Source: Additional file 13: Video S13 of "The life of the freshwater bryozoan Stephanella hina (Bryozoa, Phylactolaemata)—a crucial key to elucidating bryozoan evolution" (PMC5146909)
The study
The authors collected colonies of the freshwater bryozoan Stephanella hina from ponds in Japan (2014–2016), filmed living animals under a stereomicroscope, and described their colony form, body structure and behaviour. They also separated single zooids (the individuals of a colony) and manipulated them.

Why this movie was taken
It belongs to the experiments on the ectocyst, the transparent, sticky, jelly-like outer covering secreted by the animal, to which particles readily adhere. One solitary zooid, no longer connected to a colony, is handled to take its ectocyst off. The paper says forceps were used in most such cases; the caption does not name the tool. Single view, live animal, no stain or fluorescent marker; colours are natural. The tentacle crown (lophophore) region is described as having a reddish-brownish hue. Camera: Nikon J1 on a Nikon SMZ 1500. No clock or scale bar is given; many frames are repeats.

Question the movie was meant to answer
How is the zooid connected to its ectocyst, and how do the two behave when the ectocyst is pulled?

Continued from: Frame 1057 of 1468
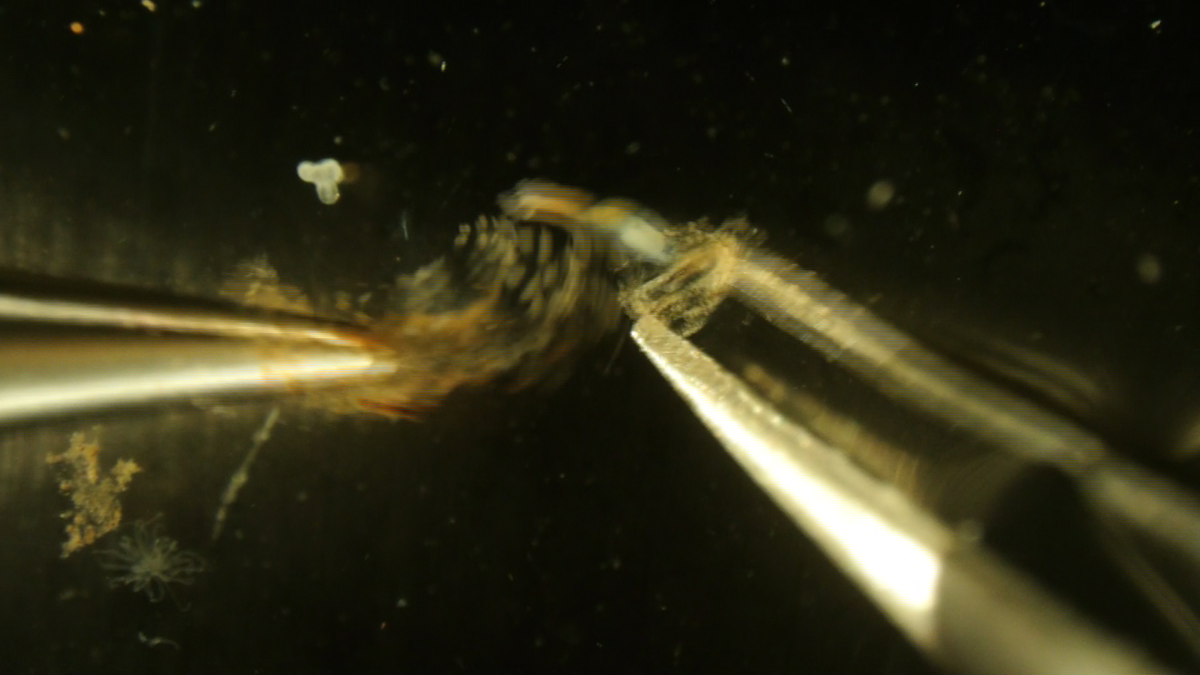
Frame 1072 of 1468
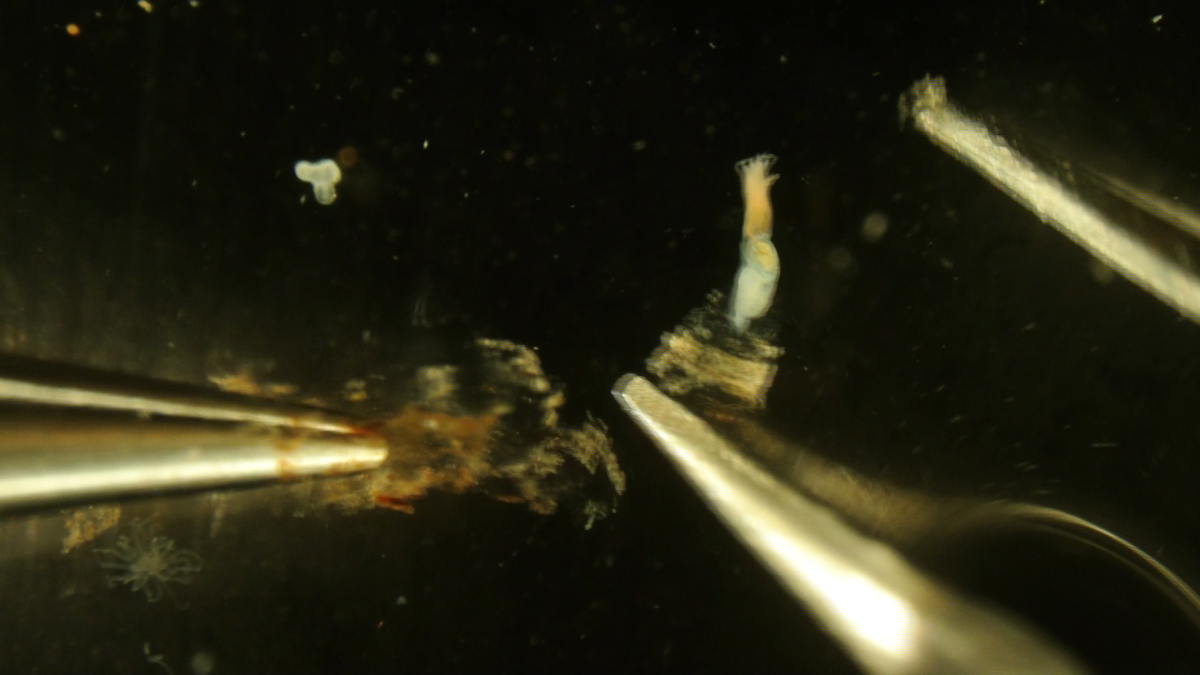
The zooid's trunk is now almost bare, and the remaining ectocyst holds it only around the tapered base. As the second forceps spread, the gel web parts: one tip carries off a small debris clump, while the collar stays at the other. The flap also loses its visible link to the zooid and remains with the first forceps. Small movements of the second forceps then swing the zooid sideways and upright again, a passive motion that settles when they steady.

The pale base ends in or just above the collar, with most of the debris beyond it. This supports sliding toward the base and a remaining basal hold, by a bond or by clear jelly. The collar now stands slightly off the metal, so sticking to the forceps alone is a weaker explanation.

Fine tentacle tips now splay clearly from the lophophore end, beyond the fraying seen while the collar was being dragged. They stay splayed as the zooid steadies, so partial eversion or relaxation is more likely than water drag alone; there is no full feeding fan.

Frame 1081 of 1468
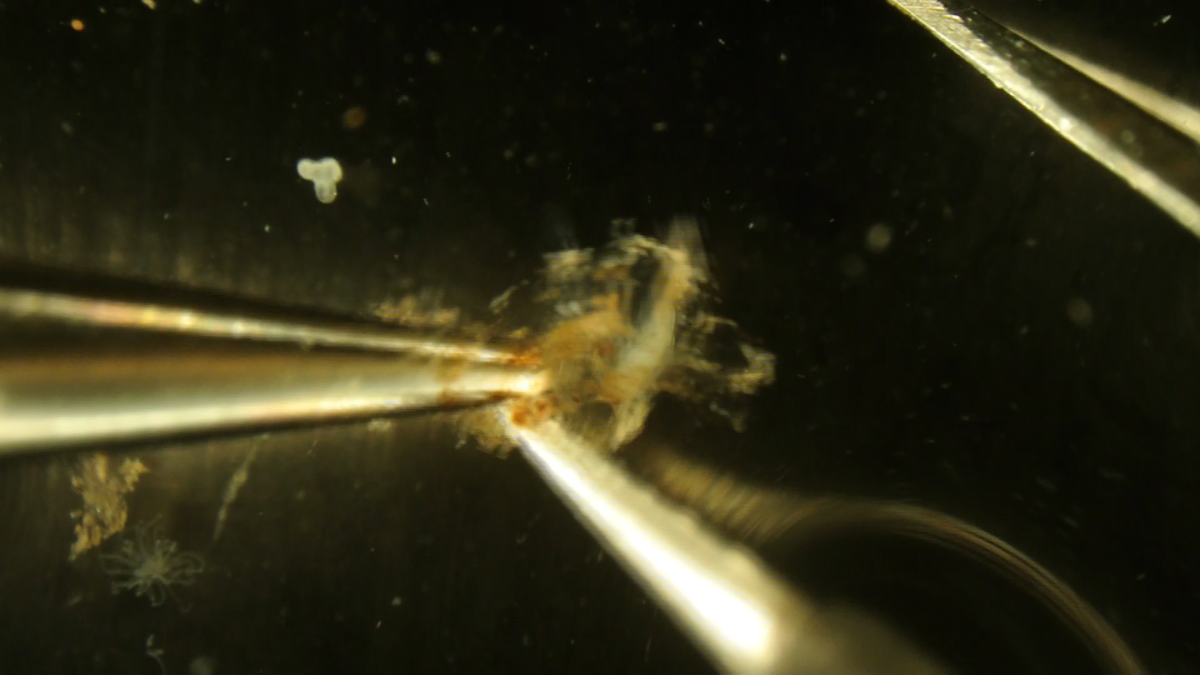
The two pieces of ectocyst are being pressed back together, and the zooid travels with the collar that still holds its base. The first forceps push the brown mass and its flap against the collar-bearing tip of the second, whose other tip stays wide open. The collar shifts and spreads, and the zooid is carried down among the debris. This movement is passive; the overlap cannot show whether the gel has stuck together again, although tacky jelly could easily do so.

Just before this, the trunk narrows to a short pale process that reaches into clear, grain-dusted jelly above the collar, and a faint pale streak seems to continue into it. That supports a hold at the narrow base. The process could be the recoiled end of the stalk or simply the tapered body wall, so the earlier link to the brown mass need not have survived.

The tentacle tips stay slightly splayed while the zooid is carried, making a brief drag effect less likely, but blur then hides the lophophore, and no contraction can be judged.

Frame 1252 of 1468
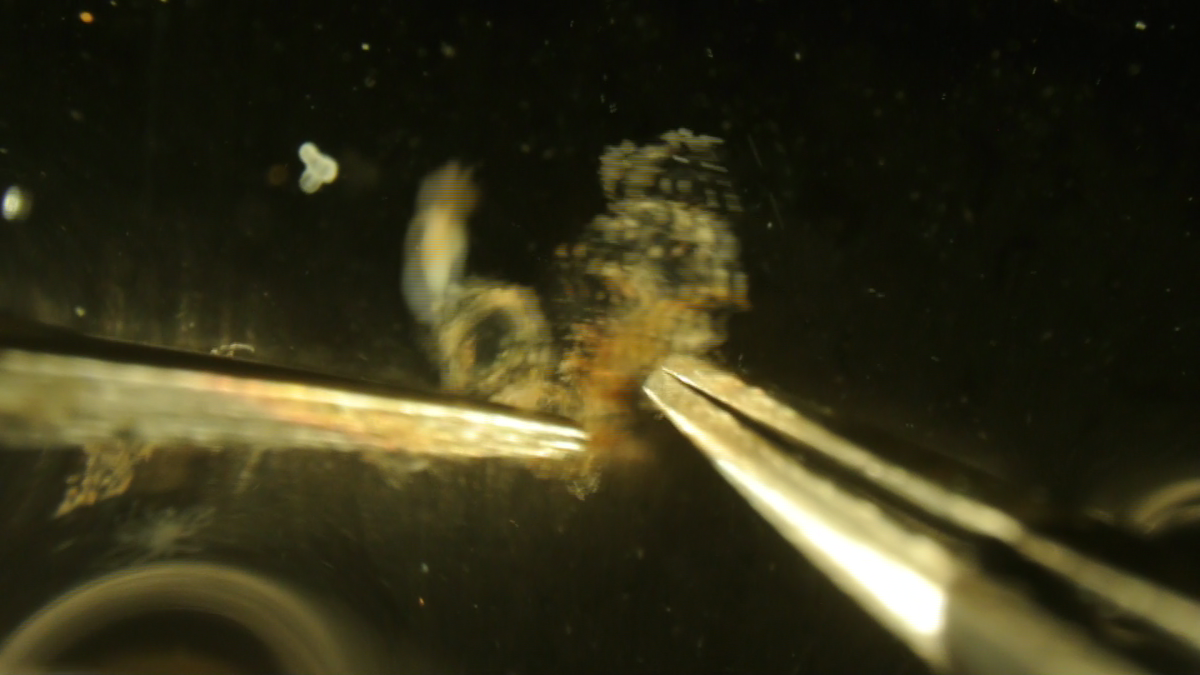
The ectocyst's stickiness now works in both directions: the remaining collar changes hands while the zooid stays attached to it by its narrow base. Twice the pieces are pressed together and twice collar and zooid part cleanly from the brown mass when the forceps separate, so brief contact does not join them firmly. After a third pressing, the opened second forceps leave the collar beside the first pair, and the zooid stands on it, its bare trunk tapering to a point above a faint fan of grains. Stretched clear jelly or a remnant of stalk probably bridges that join.

The second forceps finally close at the brown mass, which shifts with its flap away from the collar. The zooid leans the other way with the collar, now a loop around a dark hollow, possibly the empty sleeve its trunk once filled.

The lophophore changes from a long bundle with splayed tips to a compact, ruffled tuft of curled tentacles, standing outside the body even when the zooid is nearly still. The reddish part shortens by roughly 40% and broadens while the trunk keeps about the same length, so the tentacles are exposed and curling rather than being trailed by drag. No feeding fan opens, and the zooid's swings remain passive.

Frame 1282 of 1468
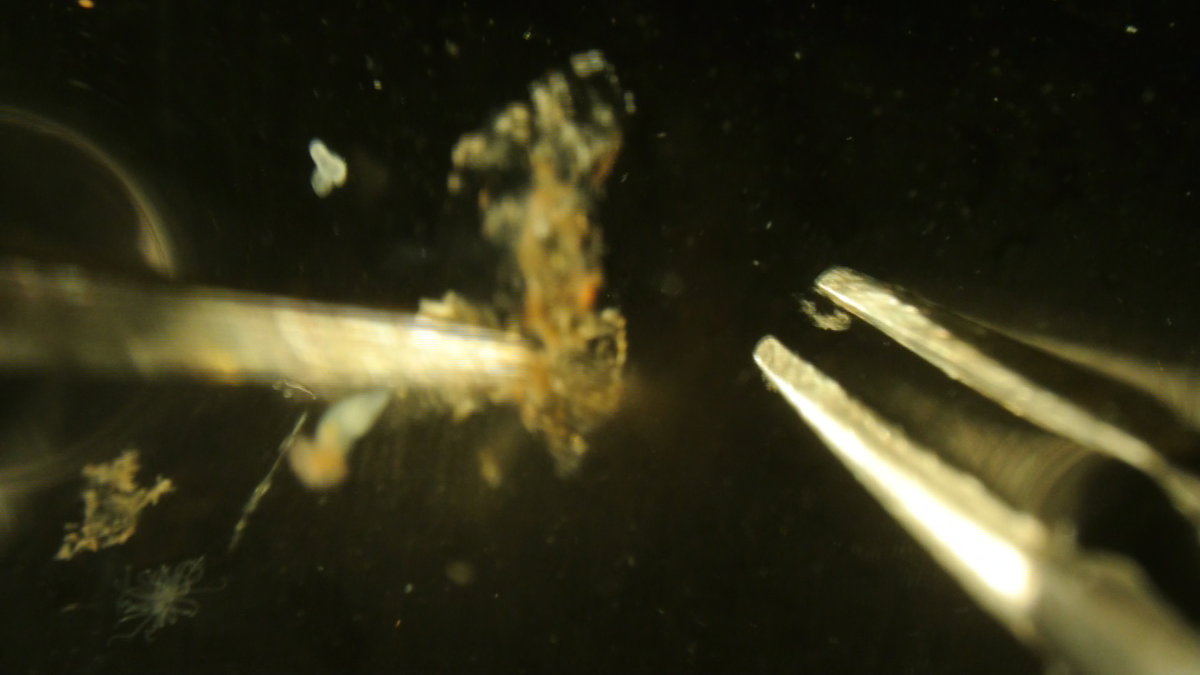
The zooid now shows a bare trunk with no obvious jelly collar, although it has not clearly come free. As the second forceps withdraw empty, the zooid tips over along the first pair, drops out of sight behind the metal, then reappears on the other side, its pale base toward the forceps and its lophophore end outward. When the first forceps shift, the zooid shifts about as far in the same direction, while the large debris clump nearby largely stays put. A clear jelly strand or stalk remnant probably still tethers the base, although water drag could carry a loose animal.

The grainy collar remnant lay on the opposite side of the forceps while the zooid was hidden. A fringe of grains now shows along the metal near the base, so the collar may simply be draped behind the forceps; whether the base has slipped out of it cannot be seen. The second forceps also pull off a small sticky clump, showing the gel again tearing locally.

The trunk looks shorter and plumper, from contraction, foreshortening or a hidden base. The lophophore stays a broad tuft outside the body, though blur hides its individual tentacles.

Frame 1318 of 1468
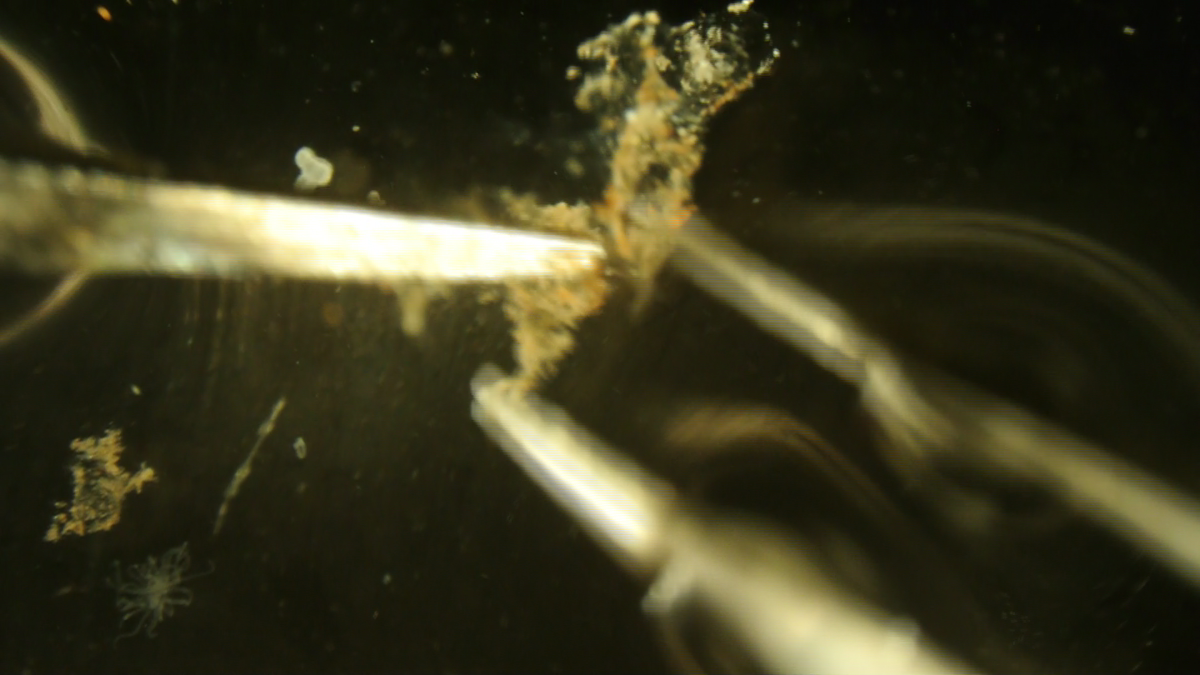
The bare zooid still behaves as if tethered by its narrow base, now apparently to a grainy lobe of ectocyst hanging from the first forceps. It disappears behind the metal while the second forceps close around the brown ectocyst mass and withdraw, then reappears on the same side as before, with its base toward the first forceps. When those forceps lift quickly, the base follows with a slight lag while loose debris nearby stays put, which makes free drifting less likely; briefly the pointed base meets the edge of the lobe. A stalk remnant or clear jelly could form this join; the movement itself is passive.

Trailing from that base, the trunk is slender and longer again, so its earlier plumpness was foreshortening, a hidden base or reversible contraction rather than lasting shortening. The lophophore end is broader than the trunk, with the crown of curled tentacles still outside the body.

The second forceps return astride the brown mass, one tip touching a hanging lobe. The zooid is no longer visible, probably behind the first forceps again, so its release cannot be inferred.

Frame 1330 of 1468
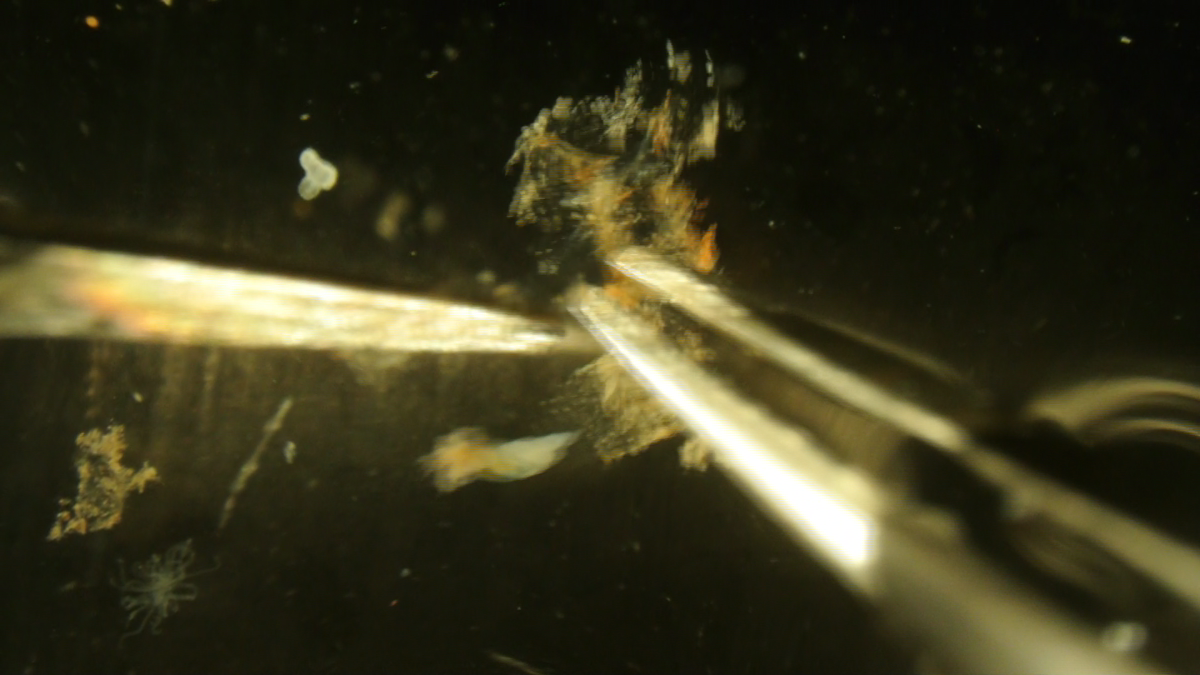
The zooid now follows the ectocyst rather than the first forceps, so its tether most likely runs into the jelly. It swings out from behind the metal with its pale, pointed base toward a grainy lobe of the brown mass and its lophophore outward. The second forceps then close on that mass and draw it off the first pair, whose tip is left nearly bare. As the two tools part, zooid and lobe shift together with the second forceps, while the first move the opposite way. The first forceps were therefore probably only holding the jelly to which the base is joined.

A narrow gap dusted with grains lies between base and lobe, so clear jelly or a fine stalk remnant could bridge it, although water drag remains possible. The trunk looks bare and intact, and its kink straightens as it is towed, probably passively. The lophophore stays broad but opens no feeding fan.

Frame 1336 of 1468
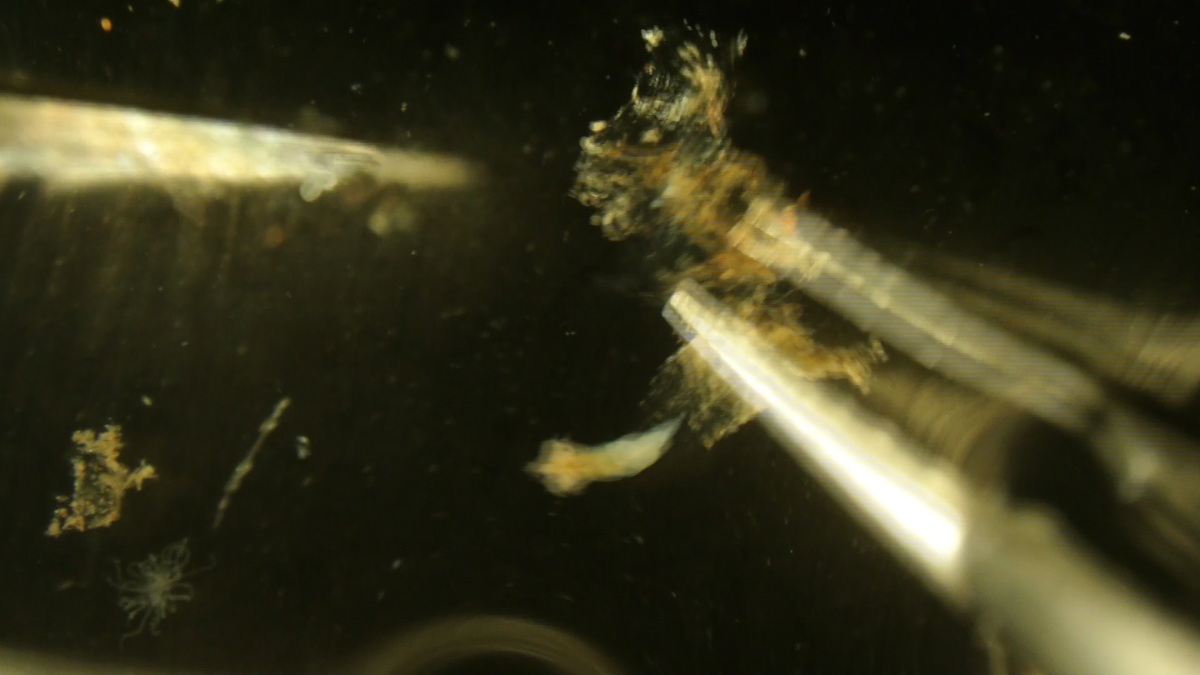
The zooid is still towed by the ectocyst through its narrow base, which strengthens the case for a tether in the jelly. As the first forceps lift away, a small debris-laden bridge of gel briefly spans their tip and the brown mass, then is gone, leaving that tool with no visible hold. The second forceps carry the mass the opposite way, and the zooid follows the grainy lobe by a similar distance while nearby loose debris stays put, making simple water drag less likely.

The pointed base now reaches the lobe's edge, and the trunk has turned and bent toward it, as expected if the pull enters at that end, though weak muscle contraction could add to the bend. The second forceps then begin to open, but debris-bearing gel still lies along both arms and the zooid stays with the lobe. The tether therefore does not depend on a tight pinch. The bare trunk keeps its length, and the lophophore opens no fan.

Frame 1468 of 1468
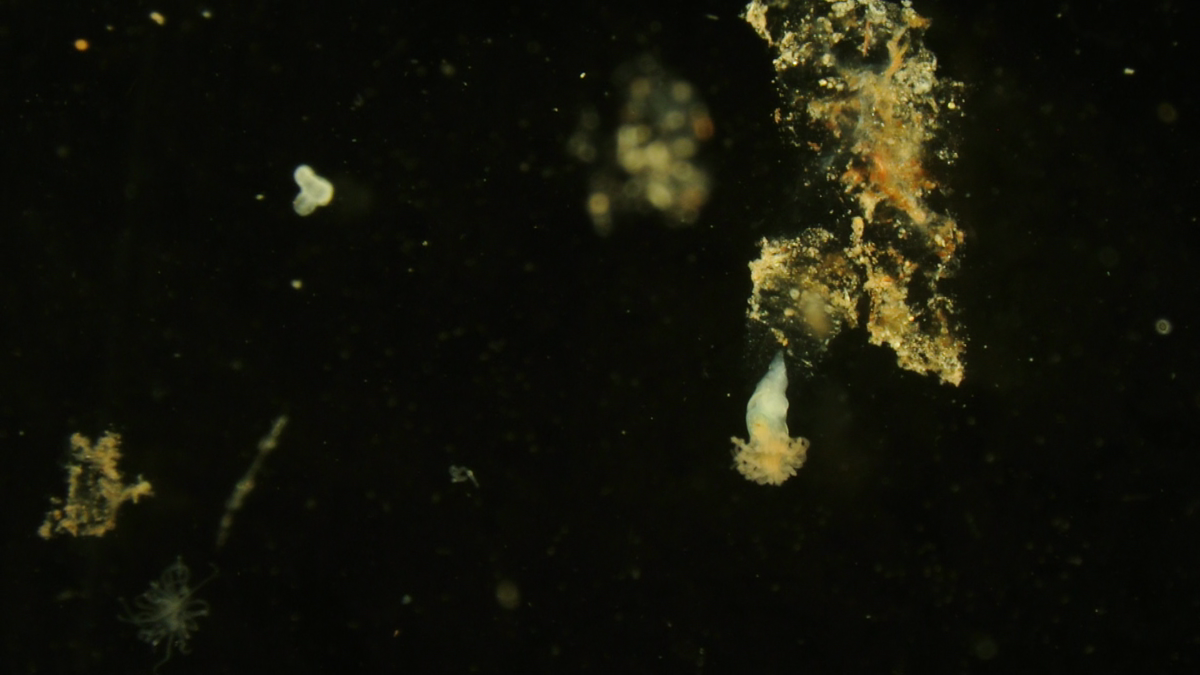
The zooid contracts and then slowly re-extends, still joined to the ectocyst at its pointed base with both forceps gone. Soon after an arm of the opening forceps passes across the animal, the trunk shortens by roughly 40% to a plump cone. It then regains about two-thirds of the lost length, becoming wavy but no thinner. Retractor and body-wall muscles probably contract in response to handling and then relax; tilt during the swing may add to the first change but explains the steady re-extension less well. In other movies of this study, stripped zooids also shorten the trunk when they try to retract and leave their tentacles outside.

The lophophore fits that picture: its curled tentacles form an exposed, ruffled crown, without an extended feeding fan. The lobe stays linked to the rest of the coat by a narrow bridge of gel. As an out-of-focus debris clump drifts toward it, zooid and lobe keep almost the same arrangement, further weakening the drag explanation. Grains outline faint clear gel around the tip; adhesion, a stalk remnant or both could join them.

The answer suggested by this animal is a sticky, tearable coat that came off most of the trunk but stayed joined at the base. The bared trunk shows no obvious rupture; whether the zooid recovers or secretes new jelly is not shown.

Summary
A *Stephanella* zooid is a soft, muscular, fluid-filled body inside a sticky, elastic jelly that its epidermis secretes. At first coat and zooid move as one (frames 1–28). The first pull stretches the gel and springs back almost fully, while the next two recover only about half (frames 214–568). The jelly then tears into lobes while the zooid hinges at its stalk end (frames 568–754). The stalk is drawn to a thread, lets go and recoils (frames 889–895), yet clear jelly still carries the animal with the brown mass (frames 937–952). Once the collar itself is gripped it slides to the tapered base, leaving the trunk almost bare (frames 1000–1072). Three pressings do not firmly rejoin the pieces, but the collar changes hands (frames 1078–1252). Later pulls show that the zooid follows the jelly rather than the metal (frames 1282–1336). The trunk finally shortens by roughly 40% and regains about two-thirds of that loss, still joined at its pointed base with both forceps gone (frames 1336–1468). Its lophophore, a closed bundle during the early pulls, frays from about frame 1018 and is an exposed, ruffled crown by frame 1204. Most earlier movements were passive; the stalk's recoil may be partly muscular. Real durations are unknown, because there is no clock and many frames are repeats.

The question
Partly answered. The coat is not bonded firmly along the whole body wall: it slides off most of the trunk with no obvious rupture (frames 1000–1072). The lasting hold is at the narrow base, where the zooid hinges, is towed, and stays joined without any grip (frames 754, 1330–1468). This agrees with histology of the species, in which the ectocyst is a layered tube with little contact with the epidermis, while the basal body wall forms a gland-rich attachment pad where the retractor muscles originate (PMC7654017). When pulled, the ectocyst stretches, recoils less and less, and tears before the zooid comes free of it. Clear jelly, blur and overlap hide the join itself, so a tissue stalk, a bond to the epidermis and simple adhesion remain possible. Complete removal is not shown, and this is one animal.

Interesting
1. The lophophore comes out as the coat comes off, and stays out. Without a coat the retractor may lack a fixed point, so it shortens the trunk instead of pulling the tentacles in; other movies of this study show stripped zooids doing this, and the late contraction here fits. Damage or simple relaxation could add to it. The change is clear, its cause is probable. Test: touch the tentacles of stripped and equally handled, coated zooids, and compare trunk shortening with tentacle withdrawal.

2. The gel may act as a mechanical fuse. It yields and tears before the body wall visibly ruptures, which could spare the animal when debris or a predator pulls its coat. The order of failure is fairly certain for the trunk, the protective role is a guess. Test: measure gel and body-wall strength, and follow survival and new secretion after stripping.

3. The base may hold the coat in two ways. The thin stalk parts from the brown debris under stretch (frames 889–895), yet the tapered base stays joined to the collar's jelly to the end. The stalk could be basal body wall, a remnant of the thin link to a neighbouring zooid, or drawn-out tissue. I am moderately sure of the local hold, unsure of its nature. Test: section the base before and after pulling, and stain its glands, muscle and epidermis.

